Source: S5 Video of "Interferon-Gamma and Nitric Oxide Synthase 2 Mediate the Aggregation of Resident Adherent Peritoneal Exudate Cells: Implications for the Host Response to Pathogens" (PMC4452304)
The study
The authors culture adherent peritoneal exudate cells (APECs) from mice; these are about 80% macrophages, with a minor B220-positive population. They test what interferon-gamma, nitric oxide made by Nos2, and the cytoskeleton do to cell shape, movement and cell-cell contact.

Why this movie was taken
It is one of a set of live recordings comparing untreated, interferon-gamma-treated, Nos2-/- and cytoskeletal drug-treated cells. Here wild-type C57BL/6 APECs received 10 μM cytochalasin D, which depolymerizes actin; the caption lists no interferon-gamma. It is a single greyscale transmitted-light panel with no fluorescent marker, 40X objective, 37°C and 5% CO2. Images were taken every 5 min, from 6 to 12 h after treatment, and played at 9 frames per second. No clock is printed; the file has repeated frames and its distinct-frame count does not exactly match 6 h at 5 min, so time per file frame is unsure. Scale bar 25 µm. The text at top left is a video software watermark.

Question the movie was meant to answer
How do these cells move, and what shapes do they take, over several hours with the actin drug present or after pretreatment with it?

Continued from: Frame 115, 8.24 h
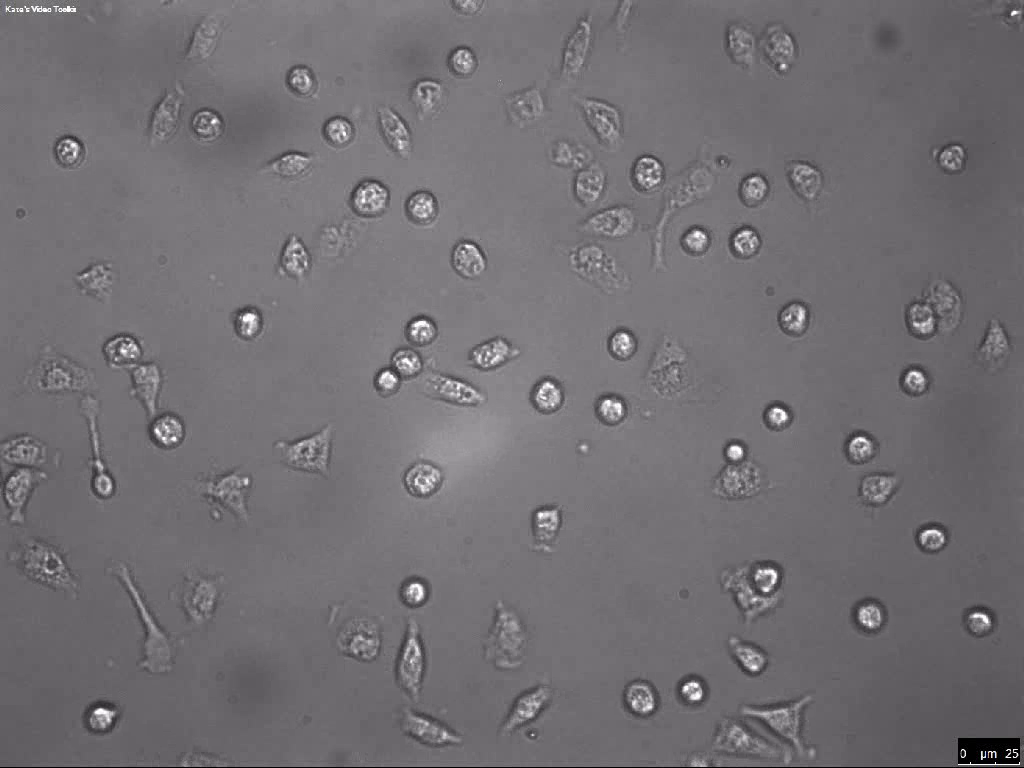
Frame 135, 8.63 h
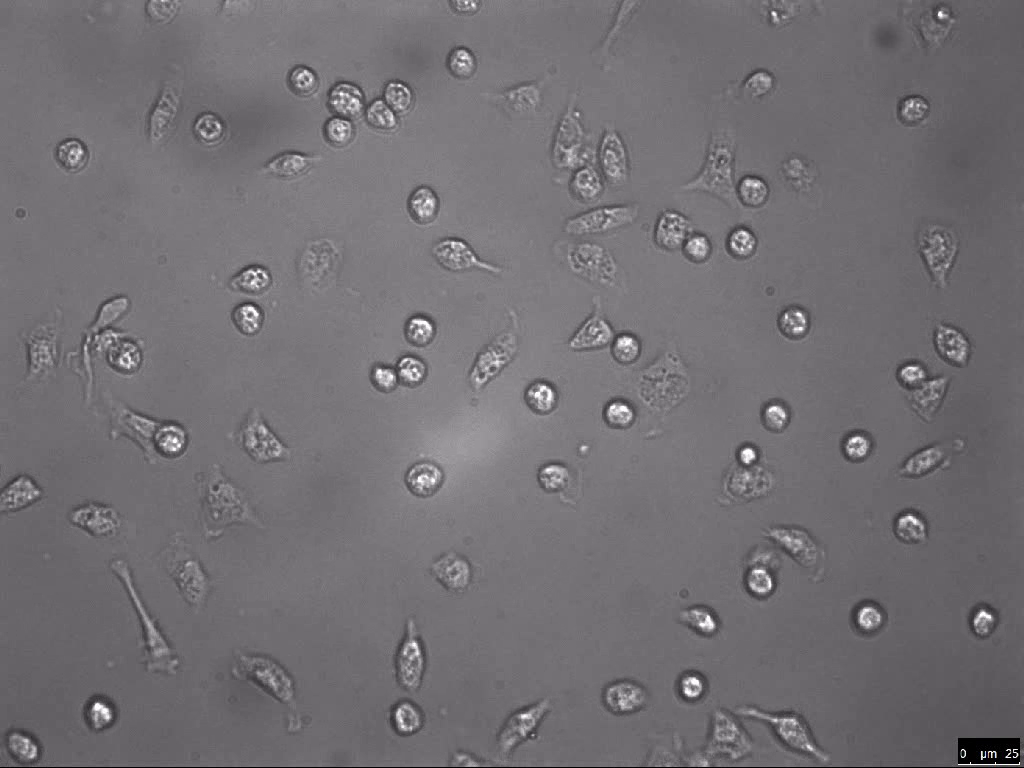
Crawling cells, probably macrophages, can reverse their front-rear polarity while staying motile. The small central cell first shifts away from the spheres with a broad, faint margin leading; it compacts, flares at the opposite end and travels about 30 µm back, its former front becoming a tapered tail, then rounds with a faint margin on one side. Rebuilding a front this fast again suggests substantial actin turnover.

The left-hand stalked cell's body is drawn roughly 35 µm back to its flared, anchored end, then passes beyond it, so the stalk now trails on the opposite side with its tip still on the same spot. It meets a second spread cell beside a sphere, where the thin processes of the two cannot be told apart. This supports anchoring followed by contractile hauling.

Contacts form and break. A flat cell crawls out from under its sphere, which stays with faint material at its edge, either a margin of its own or a thin partner. In contrast, two spread cells round up as they join a large sphere that has moved about 40 µm and a stationary one, making a four-cell cluster; adhesion is plausible, attraction unproven. The sphere above the lower-central spindle finally spreads and moves off. That spindle, the lower-left one and most spheres stay put.

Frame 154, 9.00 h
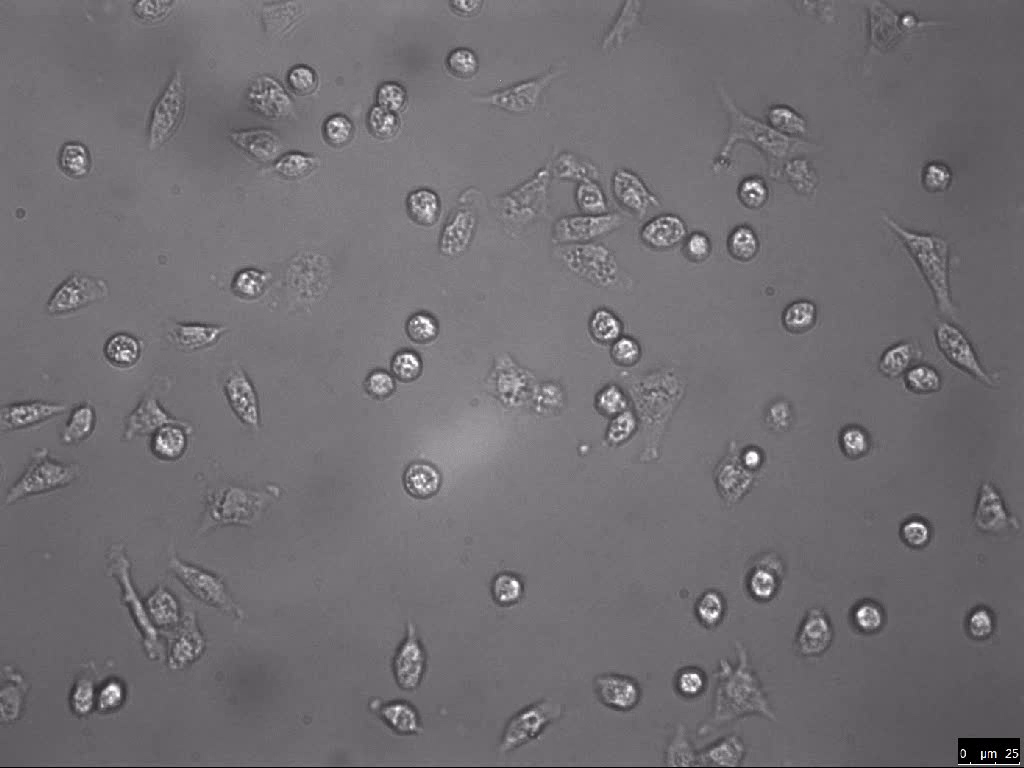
Compact cells keep mobilizing, and contact is not needed to trigger spreading. The isolated central sphere flattens into a granular cell before a crawling neighbour, the former spindle, reaches it. An isolated sphere to their right also becomes low and granular without moving, so adhesion can increase without locomotion. Both are probably macrophages.

The four-cell cluster comes apart: its large sphere spreads and moves roughly 30 µm away, leaving one sphere alone and two touching. This favours weak adhesion over stable junctions. Elsewhere, the small central cell that had reversed its polarity crawls about 35 µm, meets another sphere and compacts against it, while a triangular cell rounds up beside its partner. Rounding on contact recurs but is not universal, and attraction remains unproven.

The left-hand stalked cell is drawn back onto its anchor spot once more and compacts there. Two crawlers gather against the anchored lower-left spindle without dislodging it, implying strong adhesion. Cells on the right grow long, branched or tapered processes that reach neighbours; microtubules may support these while partly functional actin drives the remodelling. Many spheres still stay put.

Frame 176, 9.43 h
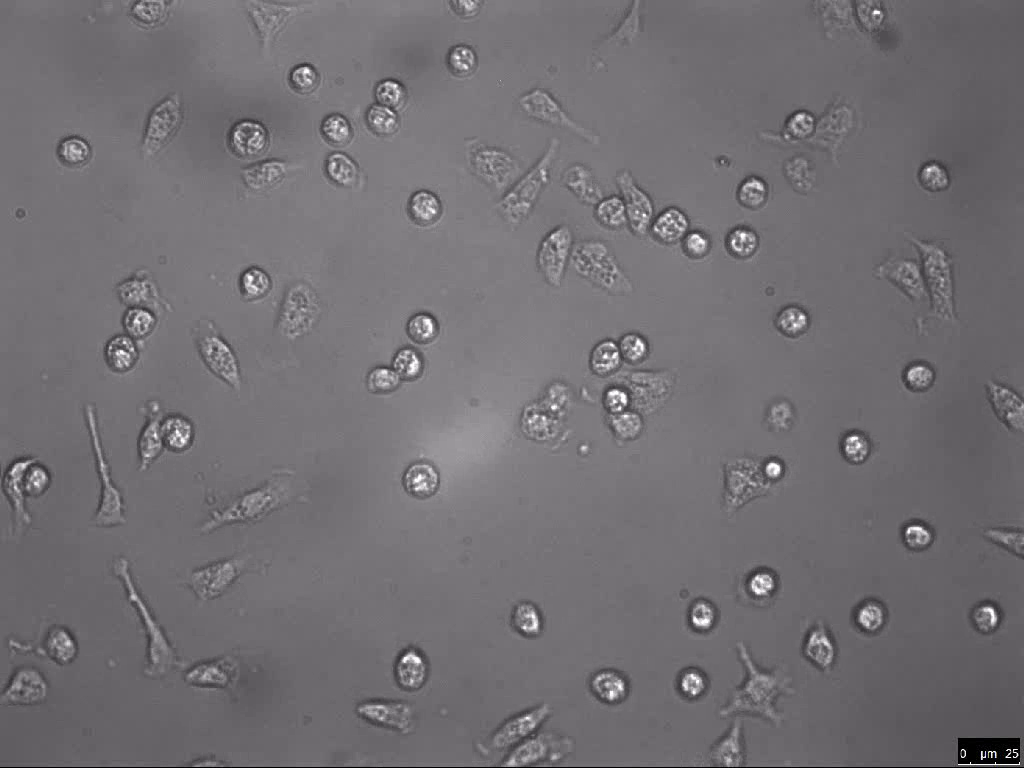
Even the longest-lived elongated shapes prove changeable. The lower-central spindle, elongated for hours, withdraws its tip and becomes a compact oval almost in place, so its shape needed continued support, perhaps from adhesions and microtubules. The lower-left spindle outlasts its two departing neighbours, but its body gathers at one end and leaves a thin stalk.

Above it, the left-hand tethered cell moves out from its old anchor spot again and draws out a stalk of nearly 50 µm, the tip staying on that spot. Its body first beads up like a drop on a thread, then respreads into a broad foot at the same end. Cortical contraction outpacing process withdrawal would explain this; partial actin loss, with microtubules persisting in the stalk, could favour it. These are probably macrophages.

A short spindle crawls about 25 µm to a sphere and rounds up against it, but a cell near the upper spheres rounds without evident contact, so touching is not required. At upper right, the branched cell hauls its long process in toward the body, as adhesion loss at the tip and contraction would produce. Most isolated spheres stay put.

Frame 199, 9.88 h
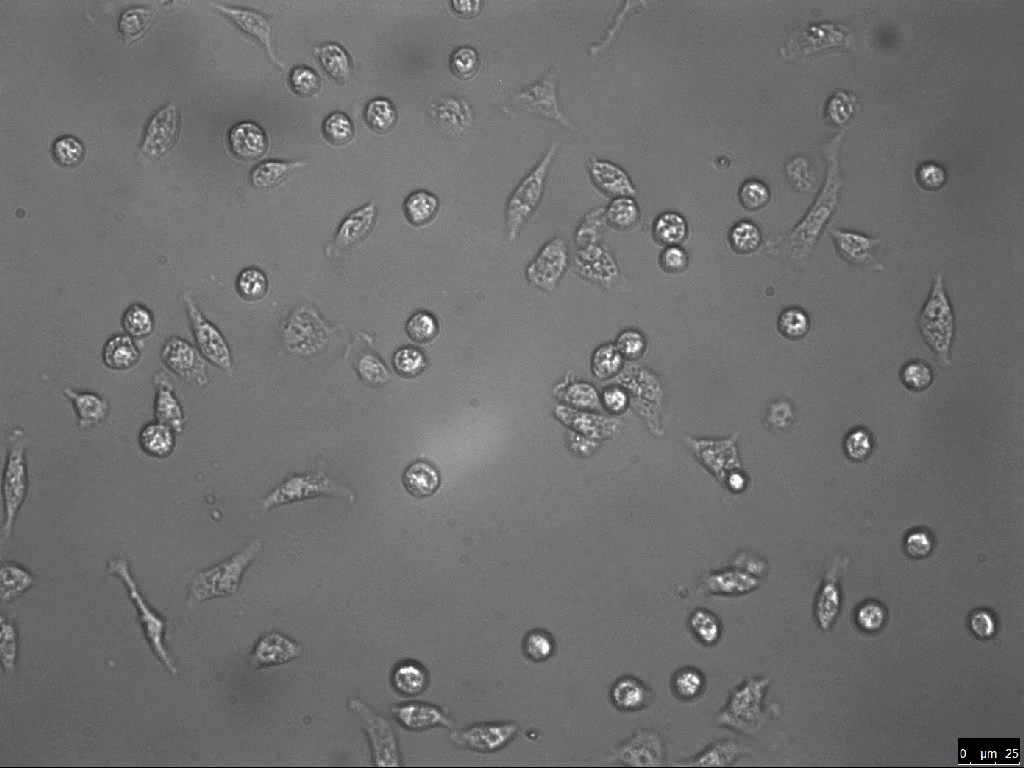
A stalk here works as a tether that pulls its cell, probably a macrophage, back to where it started. In the left-hand tethered cell the foot contracts to a bead partway along the stalk, and within about one further acquisition both bead and stalk are gone and the cell sits on the stalk's far tip, roughly 40 µm from where the foot had been. It then stretches toward the field edge on the other side, and by the end is back on the same spot. The tip must have kept its grip while the front let go, so contractile or elastic recoil fits. The lower-left spindle's body also shifts, yet its ends stay nearly put.

The star-shaped cell holds its branches for most of the interval, then shortens into a compact polygon, suggesting rapid loss of tip adhesion after slow tension build-up.

The flat cell with its small sphere polarizes with a broad margin away from it and moves roughly 15 µm, the sphere ending at its rear, which again favours towing. At upper right, a sphere spreads, crosses beside its flat partner and rounds again, while the partner lengthens to about 50 µm. Several other spheres spread, one only briefly, whereas most isolated ones stay put.

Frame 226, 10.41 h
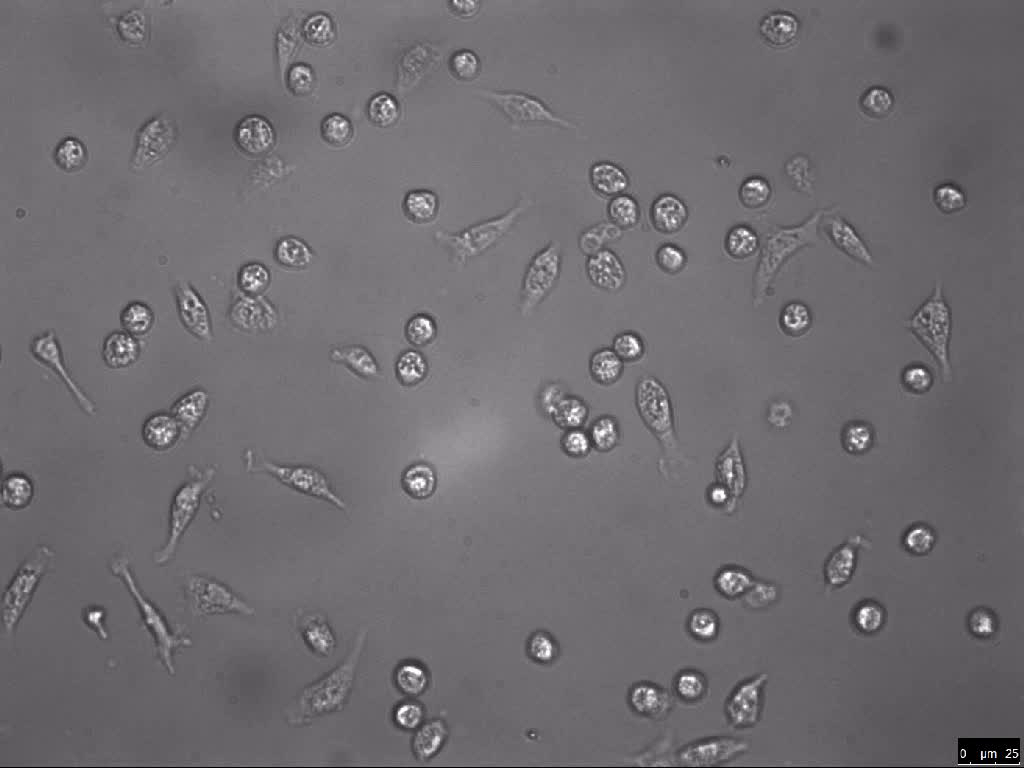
These cells still cycle between extension and contraction. In the right-hand cluster, flat cells, probably macrophages, contract into touching spheres, while their broad neighbour draws away as an oval and grows a long, faint process. Below them, a flat cell stretches to about 40 µm, then shortens stepwise into a sphere, with its faint partner still attached. Cortical contraction as end adhesions are lost would fit.

The left-hand tethered cell stretches out, recoils about 35 µm onto its old anchor spot within roughly two acquisitions, rounds there, then advances the opposite way with a 30-35 µm tail ending on the spot. Retained rear adhesion, rather than a fresh front, sets where it returns.

Two small bright cells pass at the lower left. One stays round and reaches the field edge at roughly 15-25 µm per acquisition. The other enters from below, moves about 30 µm per acquisition and carries a short tail behind it. Migrating leukocytes carry such a rear uropod (PMC2808253), so active lymphocyte-like motility is likelier than drift, though their identity is unproven.

The flat cell keeps its small sphere while reshaping nearly in place, so their adhesion is durable. The lower-left spindle stays anchored, and most isolated spheres stay put.

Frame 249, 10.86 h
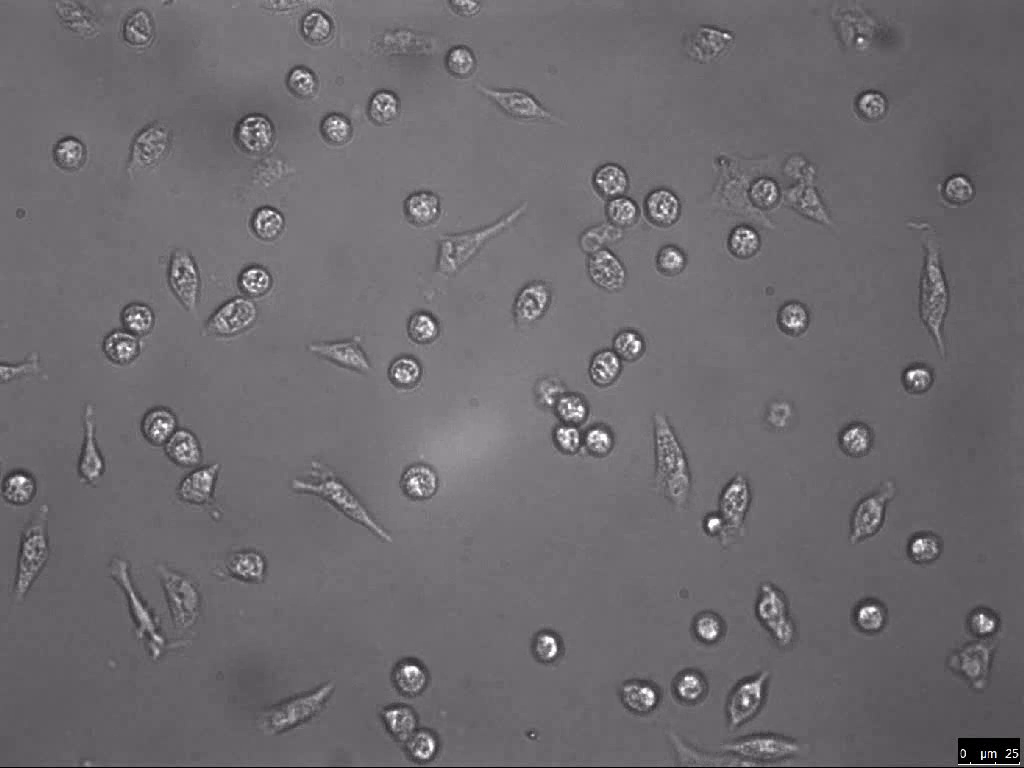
Faint forward processes here are working leading edges. In the right-hand cluster, the macrophage-like cell that grew a long process moves roughly 20 µm that way and becomes a wedge, broad end leading. A star-shaped cell farther up flattens into a very thin sheet around a sphere, a shape that probably needs substantial branched-actin assembly.

The left-hand tethered cell stretches to the field edge, then recoils: it is caught halfway back with a shortened tail, and by the next acquisition is round on its tail tip, the same spot it has returned to before. It then sets off with a new tail the other way. Elastic or contractile tension with lost front adhesion would explain this.

The small sphere stays attached while its host rounds and re-extends repeatedly, and a faint partner follows its respreading neighbour for about 20 µm, so some contacts outlast shape change. An isolated sphere near the upper edge spreads and travels about 30 µm. The small tailed bright cell moves on and reaches the left edge. The lower-left spindle stays anchored, and most spheres stay put.

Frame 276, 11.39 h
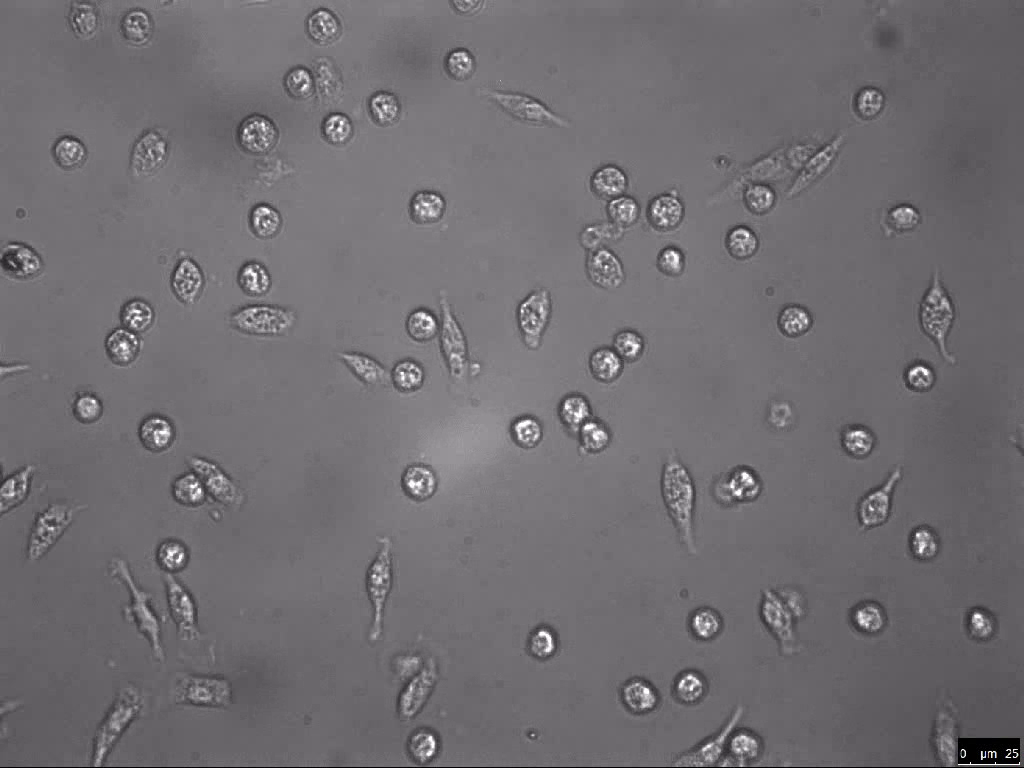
Recoil onto a tail tip recurs, now well inside the field. The left-hand tethered cell, probably a macrophage, is back on its anchor spot within about one acquisition and then stays round there. Its rear grip probably outlasted its front while cortical tension shortened the stalk; why it stops extending is not visible.

The small sphere carried by its flat host changes too. It turns from a bright, refractile body into a pale disc with one bright grain, while the host rounds up and the disc shifts around its edge. Swelling or death of the small cell, or the start of uptake, could each do this.

A spindle below the centre reverses more gradually: it withdraws its flared end, broadens its tapered one and crawls about 35 µm that way, so it rebuilds a front rather than merely recoiling. Contact does not impose one shape: in the left-hand row, one sphere spreads into a spindle as its triangular neighbour rounds up.

At upper right, the thin sheet around a sphere narrows as its neighbour elongates, leaving the sphere in place. A cell with dark material enters at the left edge, perhaps carrying ingested debris. The lower-left spindle stays anchored and many spheres barely move.

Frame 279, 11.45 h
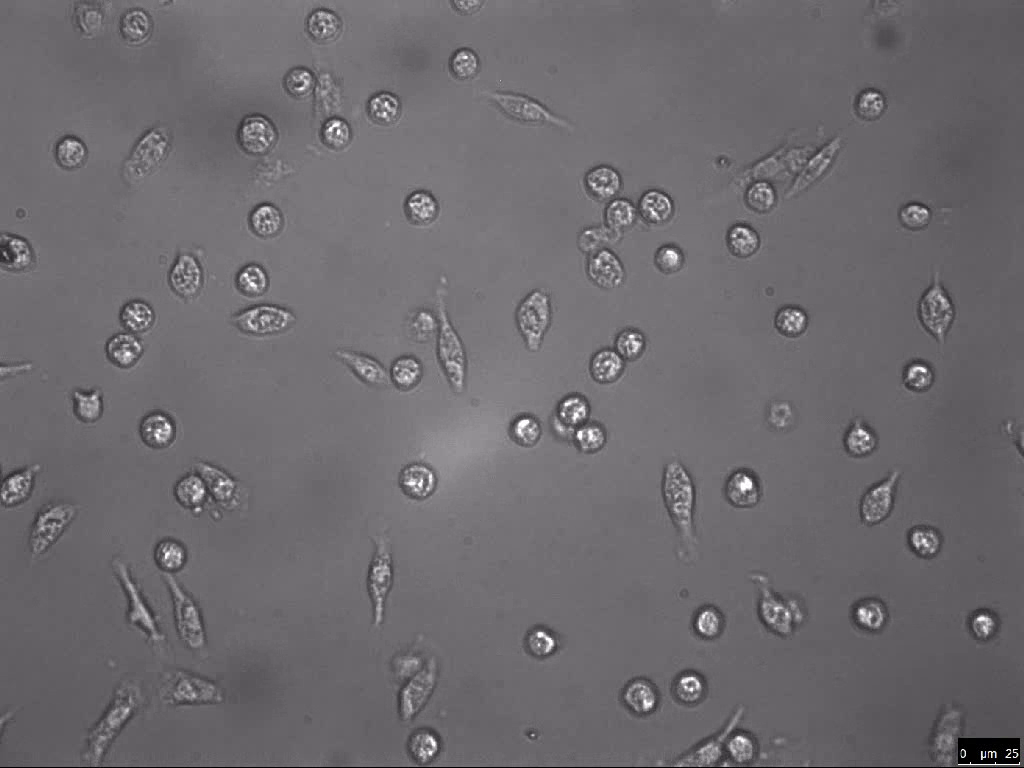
Over roughly one acquisition, these cells mostly reshape in place, so protrusion and spreading can change faster than position. The sphere beside the long central spindle loses its refractile edge and becomes low and granular without moving, suggesting greater substrate contact. The tethered cell at the left, still round on its old anchor spot, raises two horn-like projections, and a right-hand sphere grows a short point. Local residual or recovered actin assembly could produce these; pressure-driven blebbing through a weakened cortex is an alternative, particularly for such short projections.

Withdrawal is just as local. The tailed cell near the right edge pulls in its lower tail while keeping the upper point, and a lower-left spindle loses its side projections with its ends nearly fixed, so contraction need not collapse the whole cell. The pale small partner beside the rounded host disappears from view, most simply because it has moved over or under the host, although it could have been drawn inside. Most other spheres and established pairs barely change, so responsiveness remains uneven.

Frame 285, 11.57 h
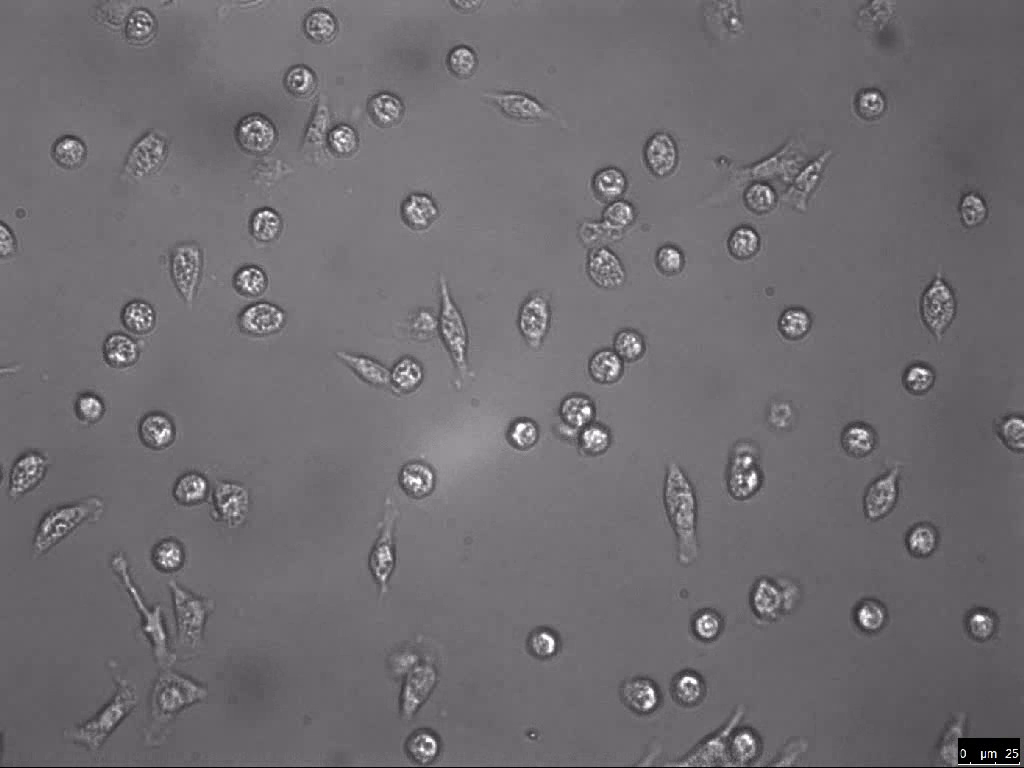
Protrusions on compact cells vary in how far they get: some collapse within about one acquisition and others lead to movement. The horned cell loses both horns and another sphere its short point, each staying in place, so neither projection found lasting grip. Failed actin protrusions or resorbed blebs would both fit. By contrast, a sphere near the right edge moves roughly one and a half cell diameters toward the side of its faint, thin process, and one from the central group leaves its neighbours over a similar distance, lengthening before it shortens to an oval. These look like front-led moves, driven by residual or recovered actin.

The long-carried small partner, now a pale disc with a bright grain, comes back into view on the other side of its rounded host, then lies along it so that the two look like one elongated cell. It is therefore more likely to have passed over or under the host than to have been engulfed. The tailed cell in the lower-right pair, probably a macrophage, withdraws its tail and rounds beside its faint partner. At lower left, a spindle thins to a stalk with a persistent, flared foot, suggesting retained adhesion. Most other spheres stay put.

